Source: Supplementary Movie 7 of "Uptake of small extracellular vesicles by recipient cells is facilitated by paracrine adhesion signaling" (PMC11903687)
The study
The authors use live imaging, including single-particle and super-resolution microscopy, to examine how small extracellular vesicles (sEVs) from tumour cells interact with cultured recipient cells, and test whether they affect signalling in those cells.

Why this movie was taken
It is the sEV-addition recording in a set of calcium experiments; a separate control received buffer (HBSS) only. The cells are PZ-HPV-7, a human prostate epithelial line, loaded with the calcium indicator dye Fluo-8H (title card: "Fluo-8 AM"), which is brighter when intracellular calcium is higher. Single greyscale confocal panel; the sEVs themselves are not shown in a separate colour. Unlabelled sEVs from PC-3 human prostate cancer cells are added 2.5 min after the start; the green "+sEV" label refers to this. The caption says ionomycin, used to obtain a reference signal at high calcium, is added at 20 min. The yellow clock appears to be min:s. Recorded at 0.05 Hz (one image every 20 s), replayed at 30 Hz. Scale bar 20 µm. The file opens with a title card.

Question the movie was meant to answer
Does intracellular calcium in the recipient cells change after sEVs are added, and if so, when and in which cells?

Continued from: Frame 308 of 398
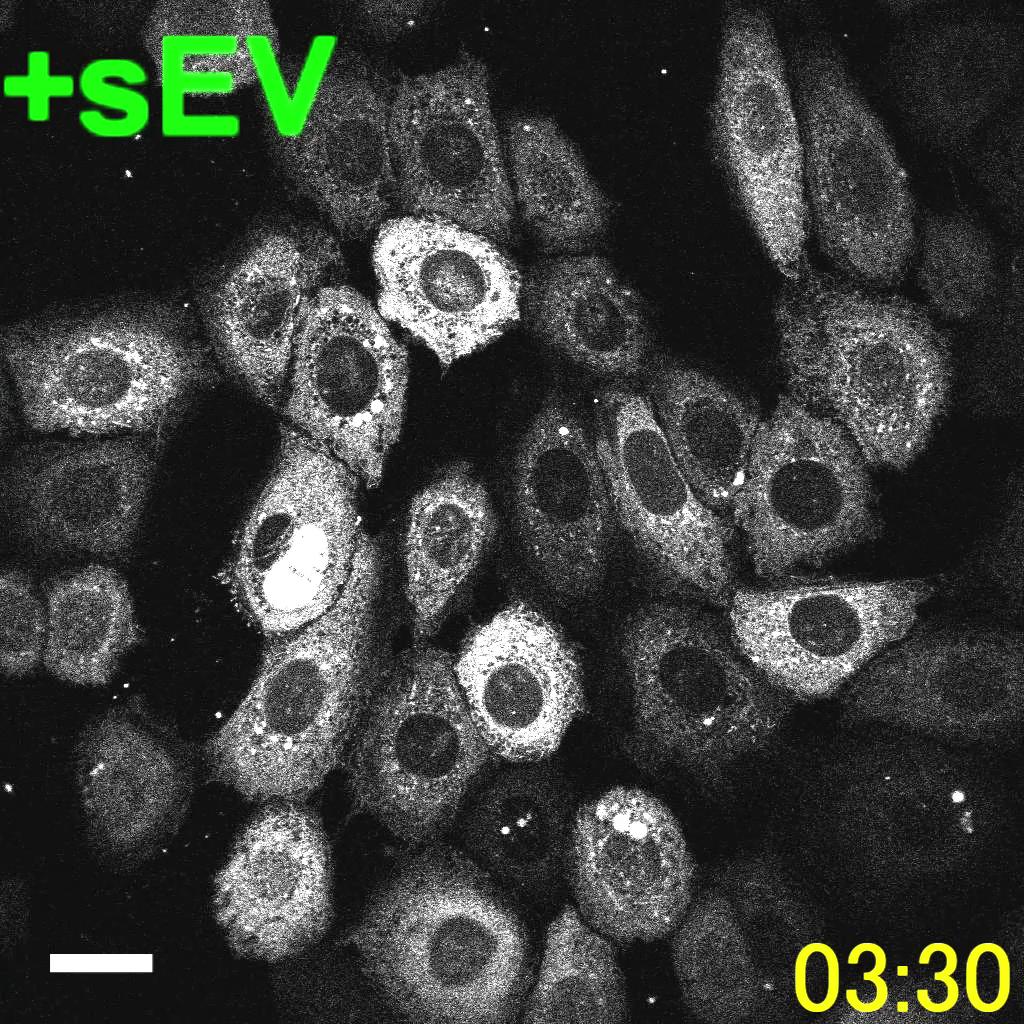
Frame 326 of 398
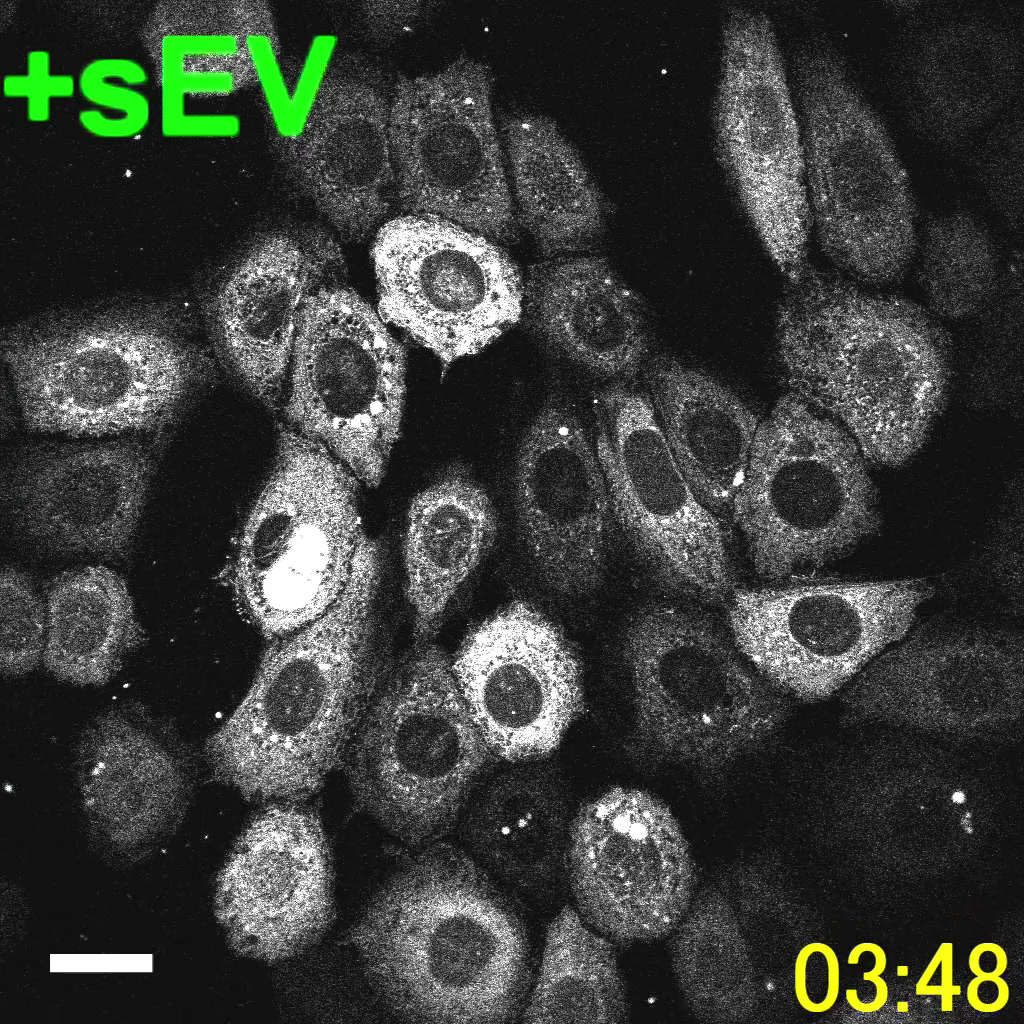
One elongated PZ-HPV-7 cell at the lower left fires its third clear cell-body transient since sEV addition, the strongest caught in it so far. Fluo-8 saturates its cell body, nearly fills the arm beside the brightest cell and hides the nucleus in one acquired image; by the next, the nucleus is dark again. Store release or influx has therefore stopped and pumps have cleared most of the calcium within two sampling intervals. Its earlier, weaker signals could have been smaller releases, or similar ones caught off their peak.

The arm and body now rise together, whereas earlier the arm or the body had brightened almost alone. Release can therefore start in part of this cell, and the earlier partial rises may be waves sampled before or after they crossed it. Counting the arm event, its rises have come six to eight images apart, roughly 2-3 min at the stated rate. Neighbours touching it do not visibly follow, even during this large rise, so effective gap-junction or ATP coupling looks weak here.

Repeated firing fits slow IP3-driven oscillation, with store and release machinery still responsive. Whether sEVs sustain it needs the HBSS control, since the baseline showed spontaneous firing in other cells.

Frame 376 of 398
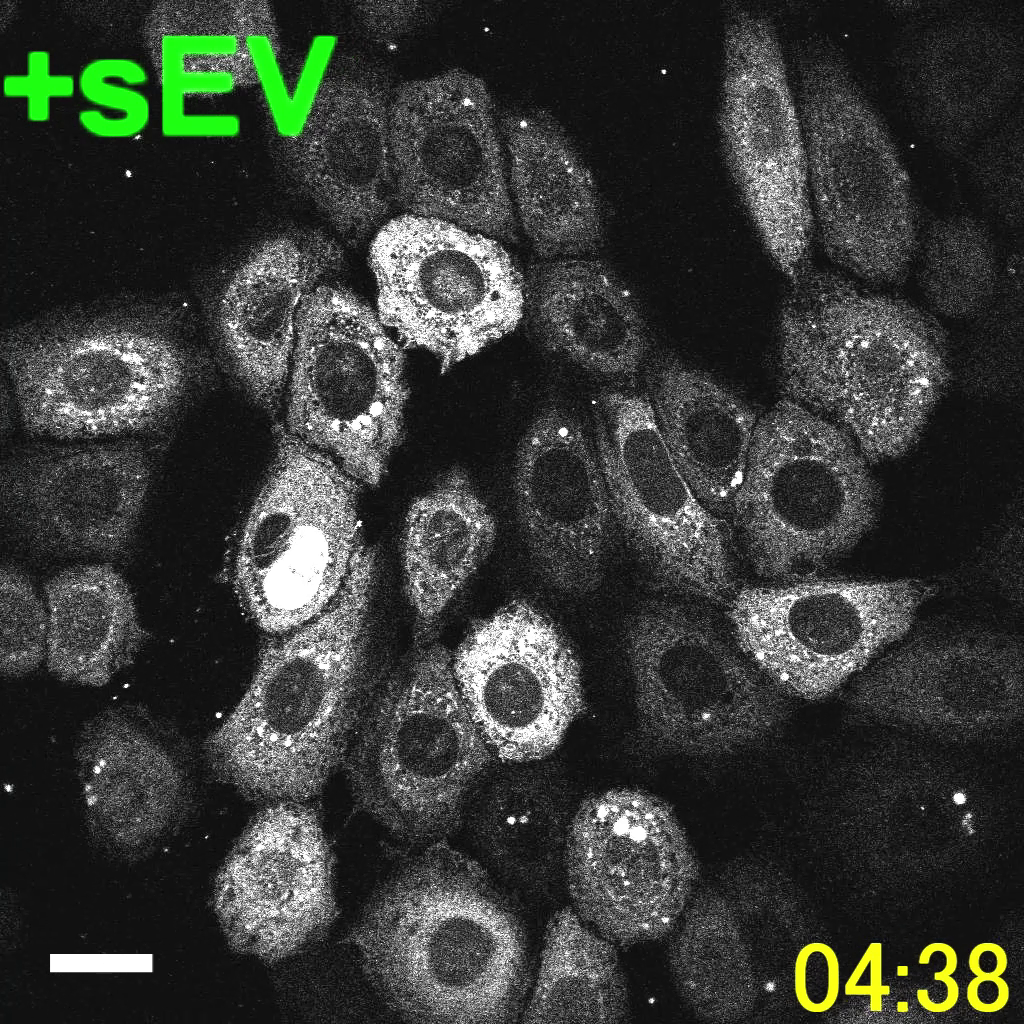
The PZ-HPV-7 cells go quiet: no cell, including the recent firer at the lower left, shows a clear calcium rise over about 50 s on the clock, or some 100 s at the stated rate. The lower-edge cell brightens slightly in one image, which may be a weak transient. Nuclei stay dark against the cytosol, whereas every strong transient so far filled or hid the nucleus. Early after sEV addition, cells fired in nearly every new image, so activity has fallen. Resting calcium has not drifted up sheet-wide either; the cytosolic signal slowly declines in most cells, which bleaching or dye loss could explain. Refractoriness, receptor desensitisation or a fading stimulus could account for the lull; exhausted stores seem less likely, because two cells recently fired strongly. A lull this short does not prove the response has ended.

Perinuclear spots slowly become more numerous or distinct in the left-margin cell, the spread cell at the upper right, the triangular cell and the oval cell near the lower edge. Without any nuclear rise, this still fits Fluo-8 collecting in organelles, perhaps lysosomes, with some contribution from focus. The spots cannot be read as sEV uptake, since the vesicles are unlabelled.

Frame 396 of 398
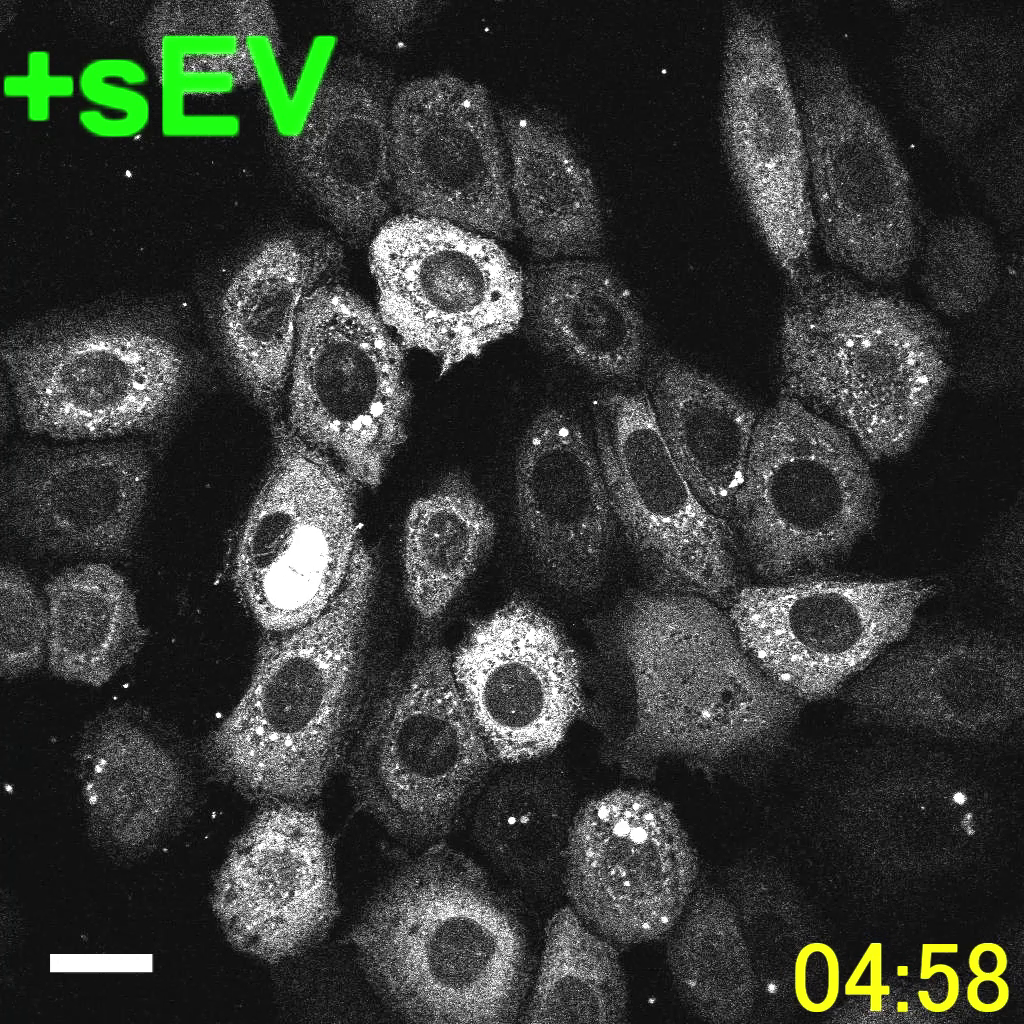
Calcium signalling resumes: after the lull, a flat, dim PZ-HPV-7 cell beside the triangular cell raises its calcium in the latest new image. This cell had also fired with the central cluster soon after addition, so it is a repeat responder that stayed below threshold for some 25 images in between. Fluo-8 signal fills its cytosol evenly and hides its nucleus, leaving only small dark spots, probably vesicles or droplets that exclude dye. Neighbouring nuclei stay sharp and dark, so this is not a focal shift. Store release through IP3 receptors or channel influx could produce such a whole-cell rise.

Its nuclear signal more than doubles, yet at its peak the cell is still dimmer than the resting cytosol of the triangular cell. A large relative rise can therefore start from little dye. The triangular cell touching it does not follow, again suggesting weak coupling, although a delayed response could be missed.

Recovery is not yet visible. One late event resembles baseline firing, so it cannot be attributed to sEVs without the HBSS control. About 12 min of images at the stated rate end before the 20 min ionomycin addition, so these rises lack the high-calcium reference.

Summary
PZ-HPV-7 cells hold cytosolic calcium low and release it in brief bursts. Store release or influx probably starts each burst and pumps end it, though no pathway was tested. Before sEVs most cells were steady, but two fired strongly on their own, in separate images (frames 36 and 46), and a third weakly. By 00:08 after the label changed, four cells had brightened, filling nuclei with Fluo-8 signal. Others then fired in staggered groups, including four together at 00:48. About half of the 37 cells followed rose by 20% or more at least once, and several refired. Rises usually cleared by the next new image, so there was no sustained plateau. Activity ran at nearly three rises per image until about 01:48, then fell to under one in two, with large single-cell transients at 02:58 and 03:38, a lull of over a minute on the clock with at most one weak rise, and a repeat responder at 04:58.

The clock implies 10 s between images, but the baseline images fill the stated 2.5 min only at 20 s, so post-addition times are probably double those shown.

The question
Yes: intracellular calcium changes after sEV addition, but in a changing subset of cells rather than the whole sheet. The movie answers when and where clearly, and cause only partly. Frames 26-96 show the baseline, about 0.6 rises per image in its five steadily focused images. Frame 106 shows the first responders, frames 116-146 staggered recruitment, frame 156 recovery, and frames 206-396 sparser firing that is no more frequent than baseline. The early burst, lasting some 3.5 min at the stated rate, clearly exceeds it, although the baseline is short. Attribution to sEVs needs the HBSS control, not shown here. The authors report elsewhere that spike delay depends on sEV concentration, which favours a vesicle-driven part. Unlabelled vesicles prevent matching contact to response, and the recording stops before ionomycin, so amplitudes lack a reference.

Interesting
First, some cells oscillate with their own rhythm. The top-row cell above the compact one rises at frames 106, 126, 156, 186 and 216, two or three images apart with mostly falling amplitude; the flat cell beside the elongated mid-sheet one rises about every four images, at 106, 146, 186 and 226. Calcium spiking is described as random sequences in several cell types (PMC2917103), so these few near-regular intervals need more cycles. Neighbours fired together about as often as shuffled cells would, so strong coupling is not evident, though 20 s sampling could hide it. Faster imaging with labelled sEVs, apyrase, gap-junction blockers and IP3-receptor or phospholipase C inhibitors would test this.

Second, calcium can rise in part of a cell. In the elongated lower-left cell the lower end rises at frame 116, the arm alone at 176, the cell body at 236 and the whole cell at 316. These may be local releases or waves caught partway; I am sure of the difference, not of which. Imaging at several frames per second would decide.

Third, bright perinuclear spots become more distinct in many cells by 04:58 without matching nuclear rises, while the cytosol dims. Dye collecting in lysosomes or endosomes is likely, perhaps with endocytosis, and focus may contribute. Some compact cells also flatten and gain contacts: the round cell at the right becomes broad and polygonal. This could be adhesion signalling or ordinary spreading. Lysosomal markers, fluid-phase tracers, volume imaging and the HBSS control would help.

